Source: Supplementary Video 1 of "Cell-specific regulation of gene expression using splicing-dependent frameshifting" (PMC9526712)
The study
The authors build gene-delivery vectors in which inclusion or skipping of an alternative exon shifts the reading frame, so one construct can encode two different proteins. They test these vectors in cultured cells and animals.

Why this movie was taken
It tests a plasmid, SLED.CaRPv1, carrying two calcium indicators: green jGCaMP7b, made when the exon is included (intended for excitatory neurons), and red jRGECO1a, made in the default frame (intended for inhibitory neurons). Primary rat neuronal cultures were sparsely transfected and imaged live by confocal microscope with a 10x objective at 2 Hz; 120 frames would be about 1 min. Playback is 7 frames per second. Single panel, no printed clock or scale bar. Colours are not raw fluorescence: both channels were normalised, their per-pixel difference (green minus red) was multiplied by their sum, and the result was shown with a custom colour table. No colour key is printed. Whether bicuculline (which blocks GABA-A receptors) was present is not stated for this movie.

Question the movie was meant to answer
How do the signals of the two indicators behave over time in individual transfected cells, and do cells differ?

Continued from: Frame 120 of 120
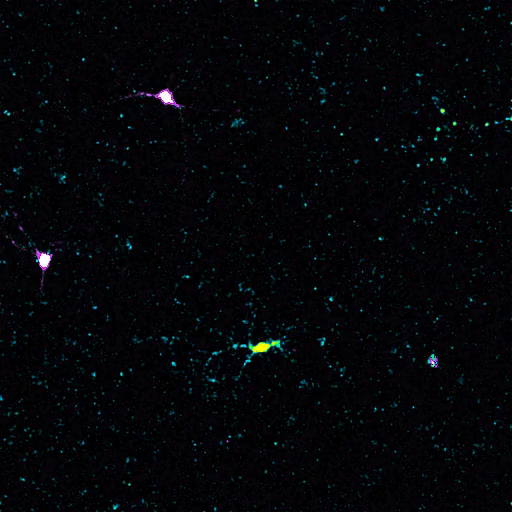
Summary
Each transfected neuron splices the SLED.CaRPv1 transcript in its own way, which sets its balance of jGCaMP7b and jRGECO1a. When it fires, calcium enters and brightens whichever indicators it holds; pumps and exchangers then remove it. Provisionally, two neurons are jRGECO1a-dominant, a spindle-shaped one is jGCaMP7b-dominant, and one is mixed.

Thirteen likely shared bursts began near 0.5, 6, 10, 16.5, 21, 26, 31, 34, 39, 46.5, 50, 53.5 and 59.5 s, with gaps of 3 to 7.5 s (mean about 5 s); the one near 34 s was weakest. Dendrites typically appeared within a half-second step and mostly faded within about 1 s. The somata's displayed signal lost half of its gain in about 0.5 to 1 s and most of it within 2 to 3 s. Recurrent synaptic excitation probably ignites these bursts. In other cultures and models, synaptic depression and slower cellular adaptation shape the gaps [PMC3795681]. The puncta do not brighten with the cells, which argues against focus shifts, but no synaptic blocker was tested.

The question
The movie answers partly. Cells do differ: the three strongly biased neurons keep the same dominant indicator from frame 1 to 120, while the mixed cell shifts between states. Signals from both indicators rise and fall repeatedly, and cells of opposite bias join the same bursts, as frames 13, 21, 43, 53, 101 and 120 show; frames 14, 56 and 79 show recovery or partial activity. In the study's second movie, bicuculline-treated and at higher magnification, two neighbouring cells of opposite bias also rise together, but in fewer, longer bursts about 12 to 20 s apart. The shorter bursts here would suit intact inhibition, but the cultures and imaging differ, so this does not show that bicuculline was absent.

The movie cannot give true response size or indicator kinetics, because the display multiplies the channel difference by their sum and saturates the brightest somata. Without a colour key, the indicator assignment is provisional. With four cells and no identity marker, excitatory or inhibitory targeting is untested.

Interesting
1. The mixed cell repeatedly shows a jGCaMP7b-dominated margin around jRGECO1a-dominated spots during bursts. On average the jGCaMP7b-dominated area grows three- to fourfold and the jRGECO1a-dominated area by about half. It may splice both ways, or two cells may overlap. Red indicators can also carry a green form that does not report calcium [PMC4846379], which would not itself rise with bursts. I am moderately confident that both signals are present, but not of the cause. Separate raw channels, higher-resolution z-stacks and single-cell splice-junction PCR would test this.

2. The upper jRGECO1a-dominant neuron peaks or appears one frame after the lower cells in about half of the bursts (for example 2–3, 34–35, 63–64, 79–80, 94–95, 108–109), in the same frame in others (13, 43, 53, 101, 120), and clearly before them in none. It lies about half a field above them, so a downward full-frame scan would give such a lag about half the time. Scan timing is the likelier cause; variable recruitment order is possible. Faster imaging, a reversed scan direction or simultaneous patch recording would separate them.

3. Burst gaps vary, yet displayed burst size shows no clear relation to the preceding gap: the weakest burst followed the shortest gap, but bursts after 3.5 s were ordinary. Simple refilling of synapses may therefore not set burst size. Confidence is low, given four cells, a saturating display and 2 Hz sampling. A multielectrode array combined with imaging, with glutamate or GABA-A blockers, could test what controls ignition and size.

